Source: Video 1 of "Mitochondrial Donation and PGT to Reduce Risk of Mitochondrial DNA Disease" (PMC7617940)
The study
The authors offer pronuclear transfer or preimplantation genetic testing (PGT) to women carrying pathogenic mitochondrial DNA variants. In pronuclear transfer, the nuclear genome of a patient's fertilized egg is moved to an enucleated fertilized egg from a donor.

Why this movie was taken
It illustrates the removal of pronuclei, a microsurgical step done 8-13 h after sperm injection (ICSI). A human zygote inside its zona is manipulated with an enucleation pipette through a laser-drilled hole in the zona. A removed pronucleus enclosed in some cytoplasm and egg membrane is called a karyoplast. The view is a single transmitted-light panel with no fluorescent marker described; the purple tint is not a reporter. The movie opens on a blue title card, "Removal of the 1st pronucleus". Whether the zygote is a patient's or a donor's is not stated. No clock or scale bar is visible in the frames supplied, the frame interval is not given, and many frames are repeats.

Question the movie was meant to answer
How are the pronuclei taken out of the zygote, what comes out with them, and how do the egg and its surface behave meanwhile?

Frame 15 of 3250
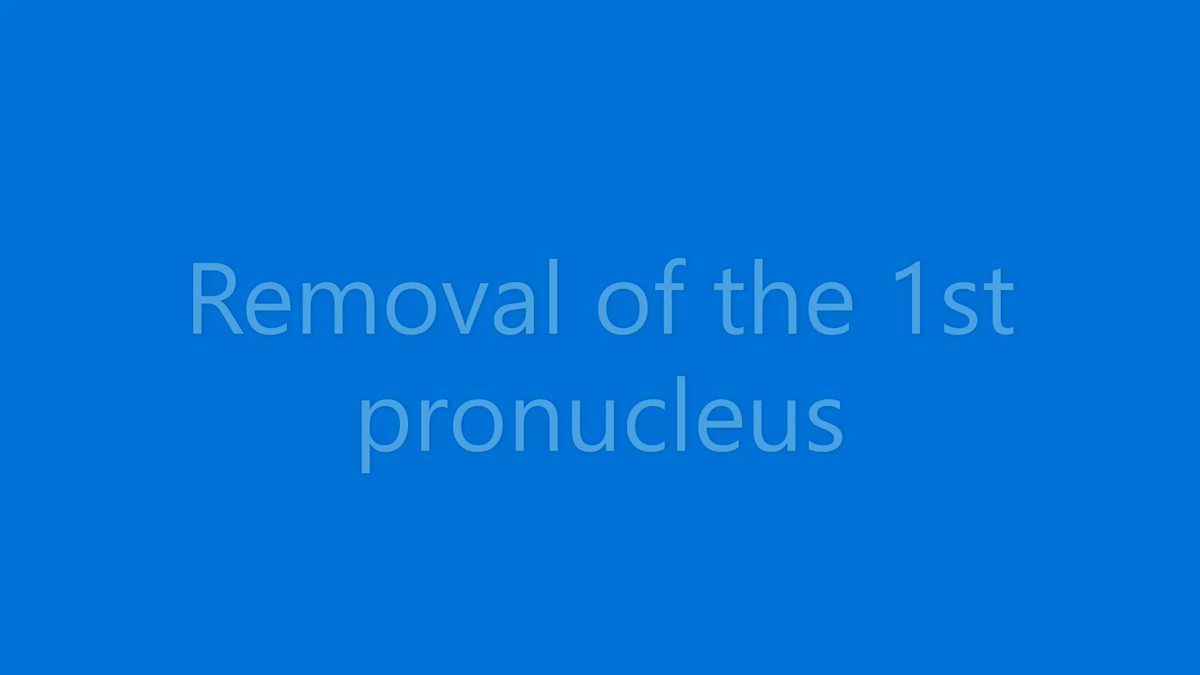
The system is a human zygote 8-13 h after sperm injection, when the maternal and paternal genomes sit in two separate pronuclei within one shared cytoplasm. Each pronucleus has its own envelope and nucleolar precursor bodies; in human zygotes generally, microtubules bring the two together before the envelopes break down at the first mitosis. The surrounding ooplasm holds the mitochondria, inherited almost entirely from the egg, with their mtDNA. A plasma membrane backed by an actin cortex encloses it, and outside lies the zona pellucida, a stiff glycoprotein shell.

Because each nuclear genome is still packaged, it can be separated from most of the mitochondria. The surgery tests whether membrane and cortex will stretch around a pronucleus, pinch off and reseal, giving a karyoplast and leaving an intact egg. In such work the cytoskeleton is usually loosened with drugs beforehand, but nothing here says which, if any, was used. The less cytoplasm leaves with the pronucleus, the less mtDNA is carried over.

No cell is visible yet: the title card announces only removal of the first pronucleus, implying that the two are taken one at a time. The zygote's condition, and which parent's pronucleus goes first, cannot be judged.

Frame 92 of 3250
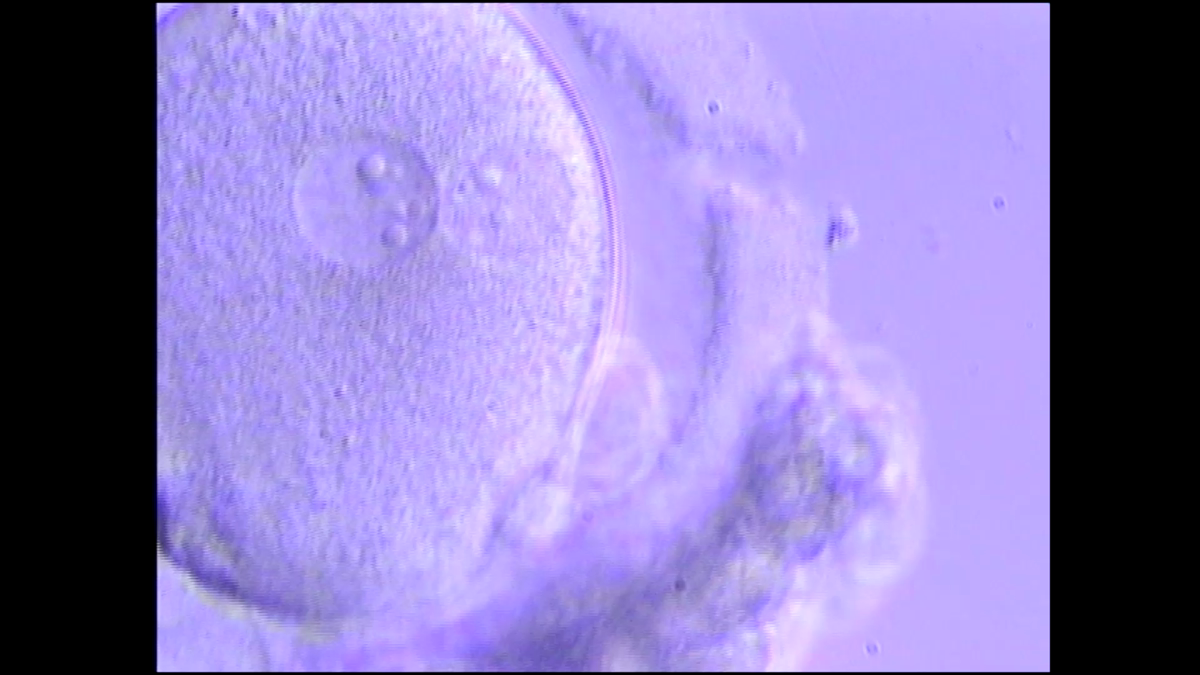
The zygote is still whole, with its two genomes meeting before surgery. One pronucleus is sharply outlined, so its envelope is intact. Its few nucleolar precursor bodies gather on the side facing a fainter neighbour with similar bodies, most likely the second pronucleus lying out of focus. In human zygotes generally, dynein and microtubules draw pronuclei together, and chromatin gathers with these bodies at the interface, readying both genomes for the first spindle. That closeness probably means the first pronucleus must be separated from its partner as well as from the ooplasm.

Evenly granular ooplasm surrounds the pronuclei; mitochondria must be among its contents but are not individually resolved. The egg surface is smooth and unindented. An oval body beside it in the perivitelline space is probably a polar body, a remnant of meiosis. The zona appears interrupted near the pronuclei, plausibly at the laser-drilled opening, and cells clinging outside are probably leftover cumulus. No pipette is visible yet, and parental origin remains unclear.

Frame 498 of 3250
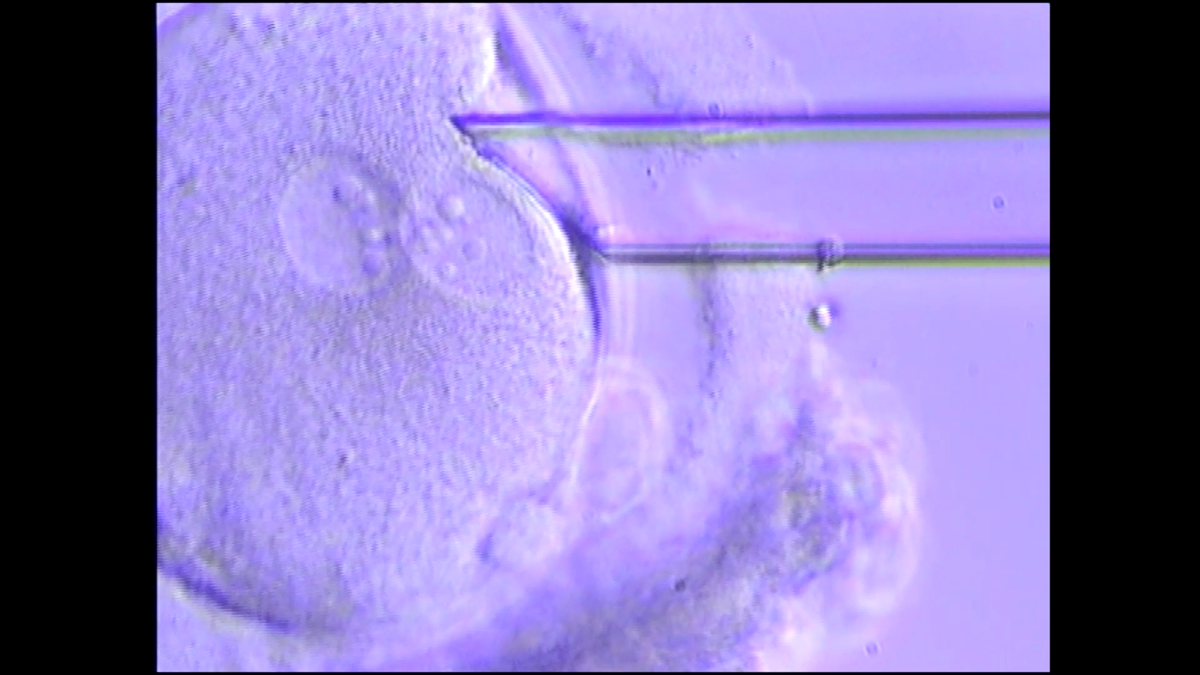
The zygote's surface is giving way to the pipette without visibly breaking. Its membrane folds inward around the bevelled tip beside the nearer pronucleus and bulges toward the opening, and no ooplasm escapes. This fits a compliant cortex, possibly loosened by a cytoskeletal drug, and a membrane with slack to wrap a future karyoplast. The zona behaves differently: its edge bends inward as the pipette enters through the opening, then springs back once the wide part has passed, as an elastic shell would.

A focus change confirms that the fainter neighbour is the second pronucleus. Both pronuclei stay rounded with visible nucleolar precursor bodies and shift inward together as the tip presses in, so the ooplasm transmits the push; their closeness may also reflect mechanical coupling. The nearer one, just under the membrane, is probably the target. The pipette bore is about one pronucleus wide, which should limit the ooplasm, and so the mitochondria, taken with it. Nothing has been removed yet.

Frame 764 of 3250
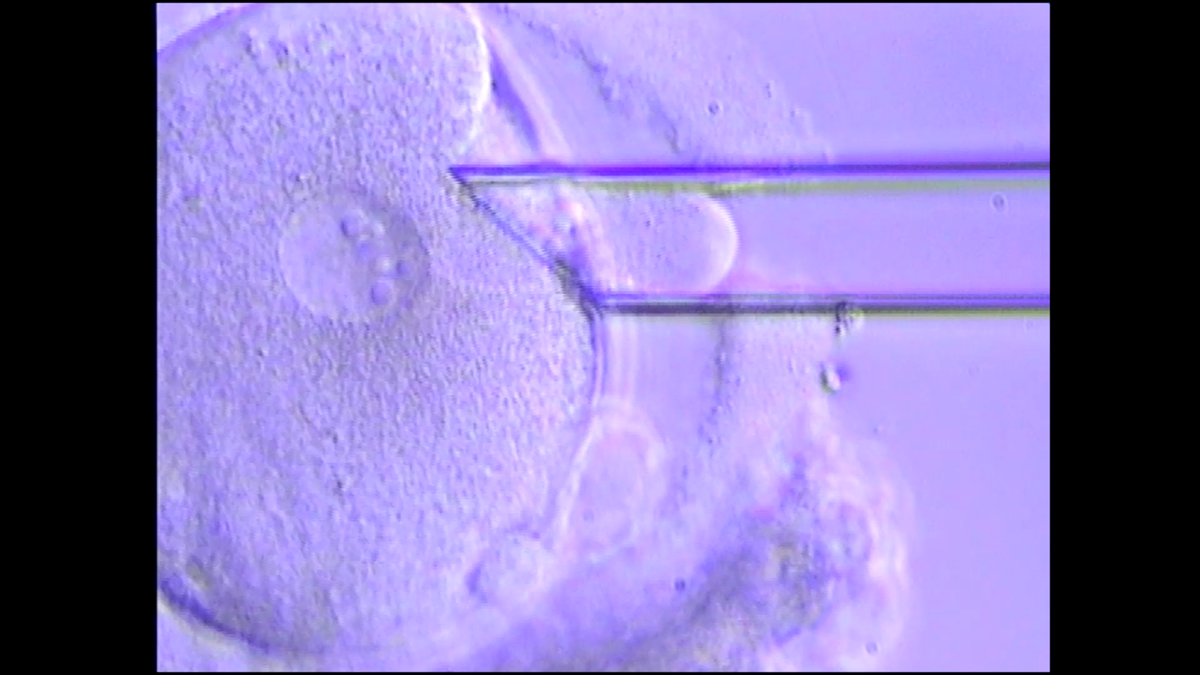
The zygote is giving up its nearer pronucleus by flowing into the pipette while the egg surface still appears sealed. Under what is presumably gentle suction, the membrane first bulges into the bore as a smooth dome holding granular ooplasm. The dome then lengthens, with no visible tear or spill, as expected if the cortex yields and membrane slack feeds the bulge. While the nucleolar precursor bodies still lie outside the mouth, a curved edge appears inside the dome and follows its front inward at about the same pace before fading from view. This is most likely the leading side of the pronuclear envelope, so the pronucleus probably straddles the mouth and squeezes in without bursting. The bodies, which sat on the partner's side, come last and now lie bunched at the mouth.

The partner stays round and nearly in place, which weakens the earlier idea of strong coupling; any microtubule links were weak, severed or perhaps drug-loosened. Some ooplasm lay ahead of the nuclear edge when it first entered, but smooth material, probably nucleoplasm, now fills most of the dome. The dome remains continuous with the egg, so no karyoplast has yet pinched off.

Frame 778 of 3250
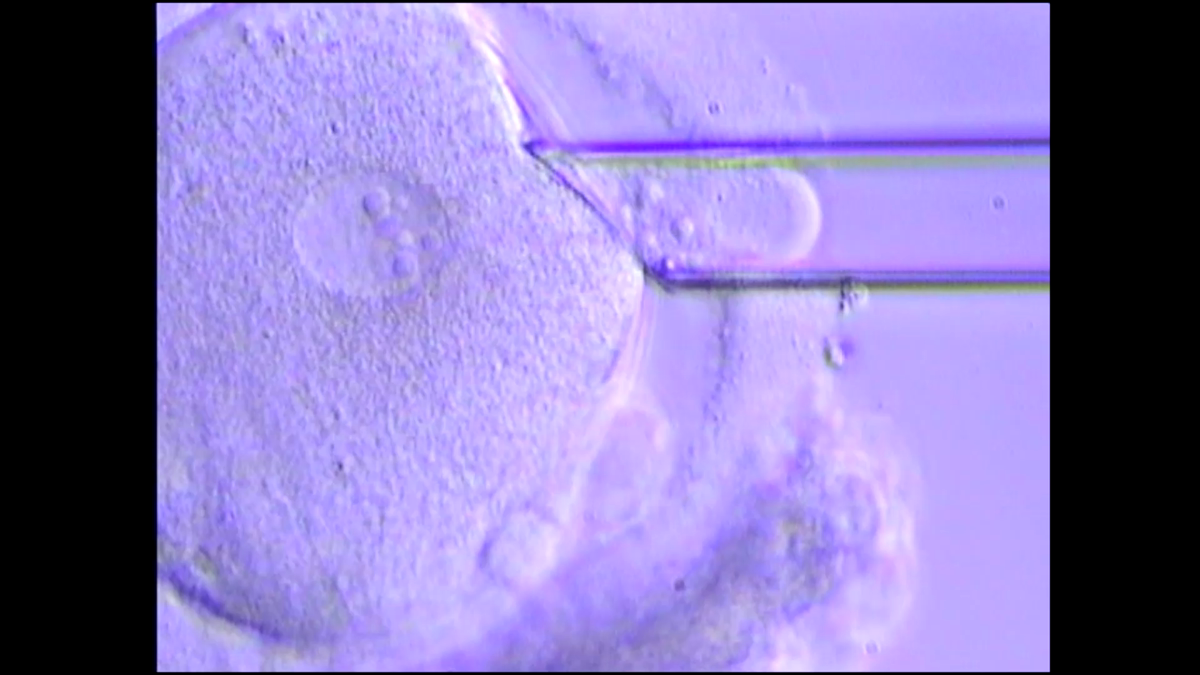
The zygote is now being drawn out with its pronucleus as the pipette backs away, and the egg surface follows rather than letting go. The dent made by the tip fills out, and the ooplasm is pulled into a blunt peak against the pipette mouth, so a broad bridge probably still joins egg and bulge. The smooth membrane dome mostly travels with the pipette and lengthens little inside it. No tear, spill or narrow neck is visible, so the karyoplast has not separated.

The pronucleus advances relative to the pipette: its nucleolar precursor bodies pass from the mouth into the bore and spread apart. They remain distinct and grouped behind smooth material, probably nucleoplasm, so the pronucleus has probably entered as a unit and is less squeezed, though its envelope cannot be traced.

The partner stays in the egg but shifts slightly toward the pipette. The far margin of the egg moves the same way by about a third as much, so part of this shift is the whole egg being pulled. Viscous drag through the shared ooplasm could explain the rest without a direct link between pronuclei.

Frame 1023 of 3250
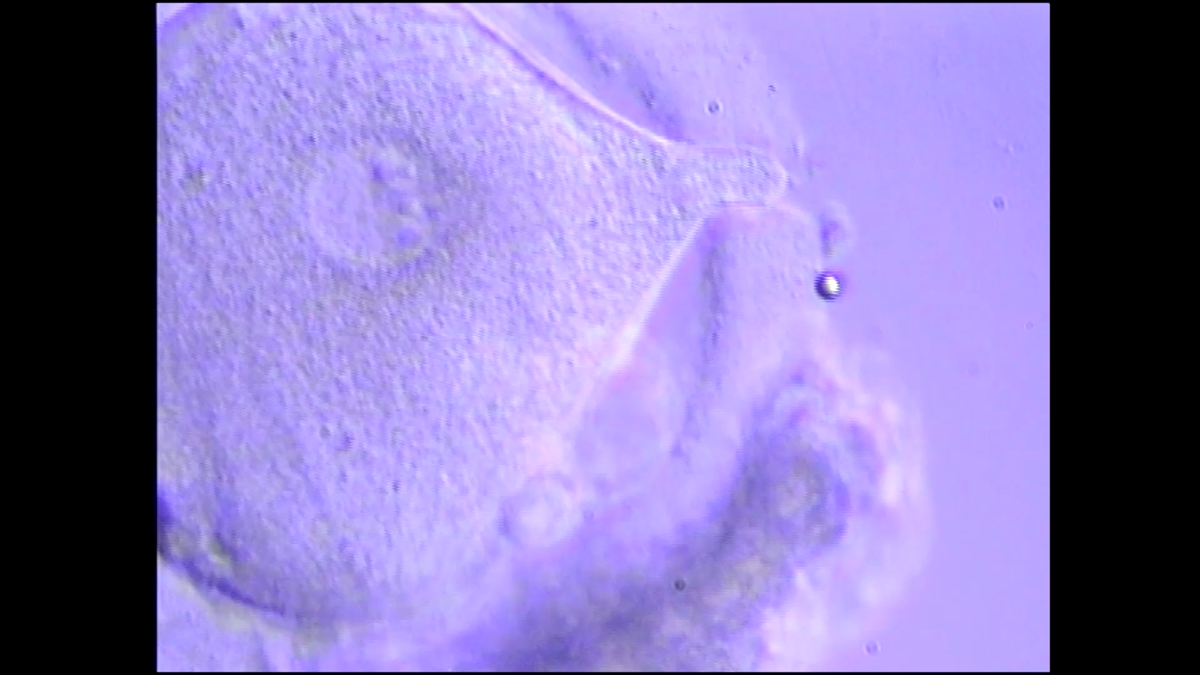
The zygote has parted from its first pronucleus, and the pinch happens inside the pipette. As the pipette withdraws, the egg stretches into a cone. The nucleolar precursor bodies line up across the bore, with smooth nucleoplasm ahead of them, still on the side that faced the partner, and granular ooplasm trailing behind. This trailing column then pulls away from the pipette wall and narrows to a neck. It parts just behind the bodies, too quickly for the last thread to be seen.

Clear medium then separates a smooth, rounded karyoplast from a round-tipped finger of ooplasm that slides out of the mouth. Nothing spills from either end, so both membranes have probably sealed. The bodies lie close to the karyoplast's rear edge, so most of the granular ooplasm that trailed, and presumably its mitochondria, stayed with the egg in the finger.

The finger's tip draws back quickly at first and then more slowly, shortening the finger by nearly a third, while the cone persists. The cortex therefore recoils a little but not strongly, as it might if its actin had been loosened. The second pronucleus stays rounded inside the egg, its bodies still on the side facing its lost partner.

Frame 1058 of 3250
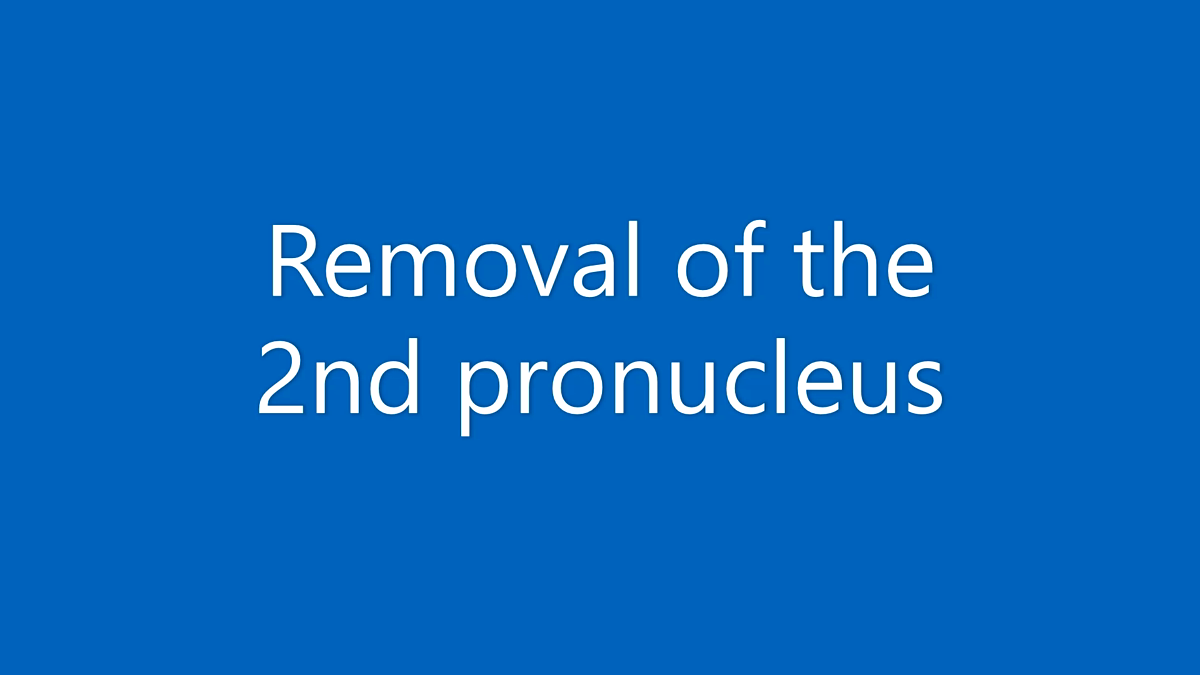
The zygote shows no new behaviour before the title card cuts in: its surface stays closed, the finger of ooplasm still projects through the zona opening, and the second pronucleus remains rounded in place. The lack of recoil over this brief stretch fits a slack cortex but adds little, because the view ends too soon to show whether the finger would retract.

The card announces removal of the second pronucleus, which confirms the one-at-a-time order. At this stage the egg holds one parental genome, of unknown origin, along with nearly all its ooplasm and mitochondria. Both pronuclei are needed, since in mammals generally maternal and paternal genomes carry different imprints and neither can replace the other. The remaining pronucleus lies deeper than the first did, so the pipette will probably have to indent the egg further, or draw more ooplasm, to reach it. How much time the cut skips is unknown.

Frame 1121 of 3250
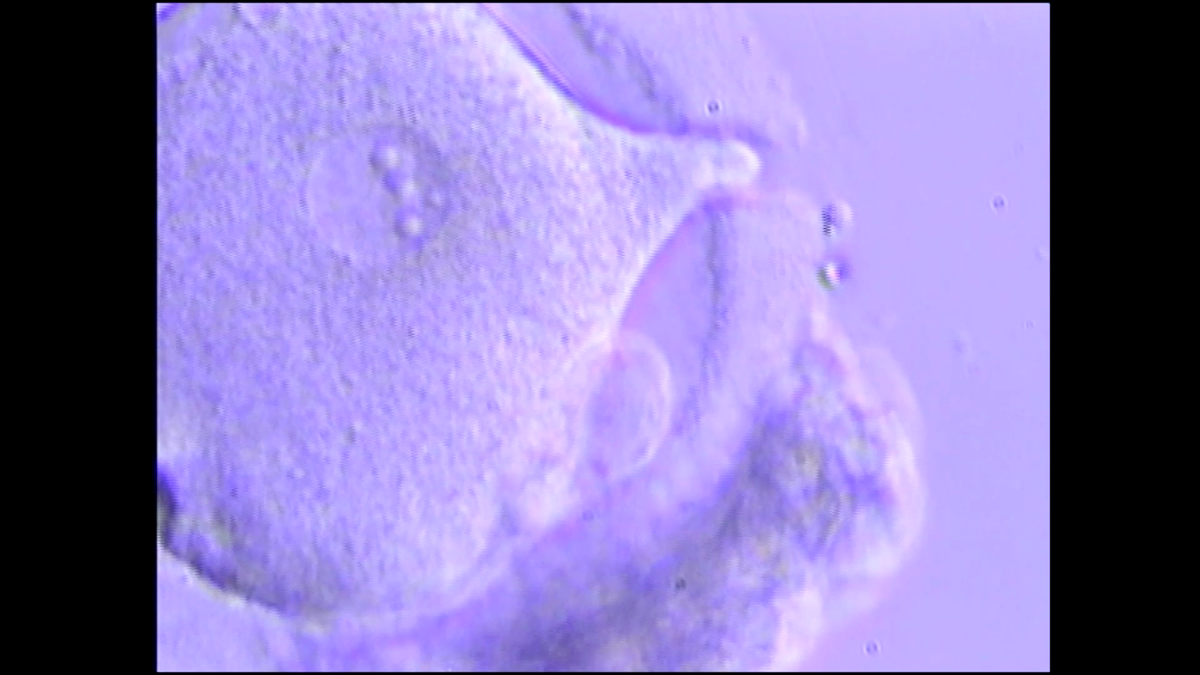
The zygote has kept its second pronucleus intact after losing the first. The envelope is smooth and round, so the earlier stretching has not visibly damaged it. Three or so large nucleolar precursor bodies still line up on the side that faced the lost partner. This alignment therefore does not need the partner's continued presence, at least over the unknown time skipped. Microtubules or a centrosome left on that side might hold the bodies, but they may simply not have had time to drift, especially if drugs have stilled the cytoskeleton.

The egg surface has partly recoiled during the cut. The finger's tip has drawn back by about a further fifth of a pronuclear diameter, roughly 5 µm if human pronuclei measure 25-30 µm [PMC4359624], leaving a short, blunt stub. The cone's once straight flanks now curve inward as the egg body rounds up. Cortical and membrane tension are therefore weak or slow rather than absent, and the zona edges may be what still holds the stub. No ooplasm leaks, which supports resealing. The probable polar body is still beside the egg. No pipette is visible, so the second removal has not begun.

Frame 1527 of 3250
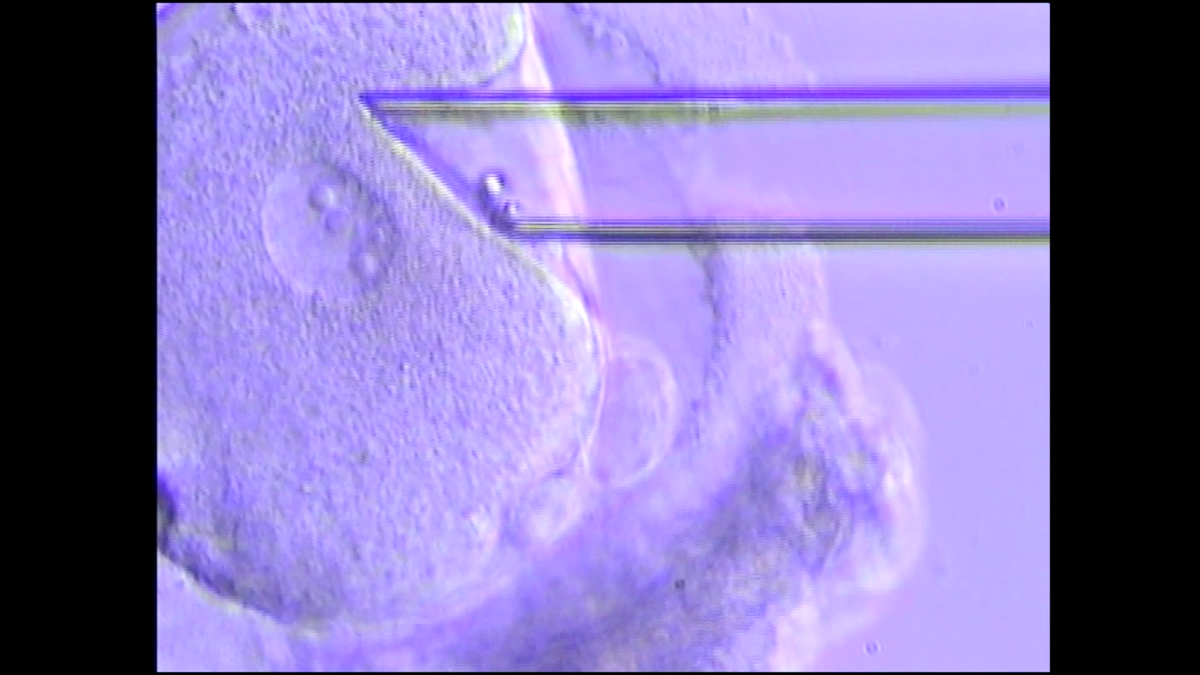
The zygote now yields inward around the returning pipette, and its second pronucleus stays intact. The cone and finger persist while the egg is untouched, then disappear as the pipette passes through the zona opening and pushes the surface back, leaving a rounded contour on either side of a deep fold. The deformation was therefore not fixed. The zona edges may have helped hold the finger out, as suspected, though pushing alone could also flatten it, so weak recoil remains plausible.

The membrane lies as a smooth line along the bevel, with no tear or leakage and no dome in the bore yet. The indentation goes deeper than the surface reached at first contact, as expected for a pronucleus lying farther in.

The pronucleus shifts away from the tip and stays rounded, probably carried by displaced ooplasm. Its nucleolar precursor bodies now look less tightly aligned, which could mean rotation, movement inside the nucleus or a focus change. A layer of ooplasm still separates it from the membrane, so some will probably leave with it.

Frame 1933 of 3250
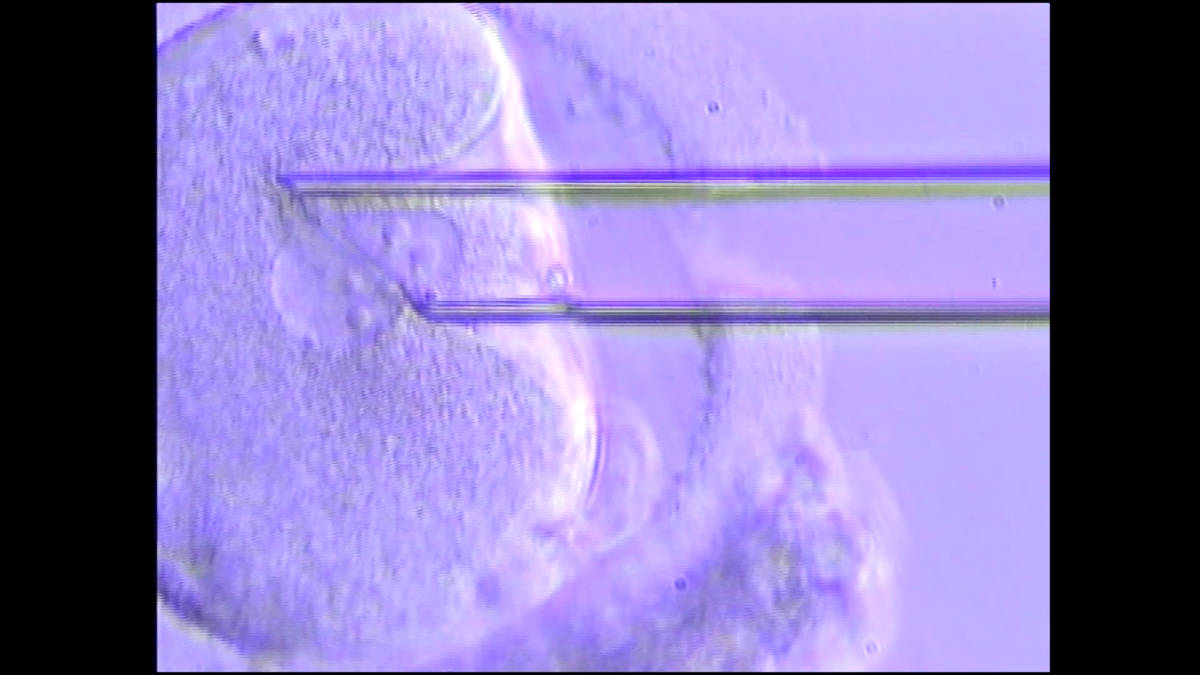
The zygote is now feeding its second pronucleus into the pipette, and the nucleus changes shape as it goes. The tip first pushes deeper until its bevel lies against the pronucleus, then stays nearly still, so the later inflow is probably driven by suction. A dome of granular ooplasm enters first, pushing a small particle ahead of it up the bore. This ooplasm, surely carrying some mitochondria, will probably form the front of the karyoplast, as I had expected from the layer in between.

The pronucleus follows and now straddles the mouth: a smooth, outlined lobe containing nucleolar precursor bodies is inside, while the rest remains rounded outside with at least one body. No mixing of nucleoplasm and ooplasm is visible, so the envelope is probably deforming without rupture. The bodies sit mostly on the pipette side and lead, whereas in the first pronucleus they trailed. The egg surface folds closely around the pipette without leaking, and the bulge remains continuous with the egg.

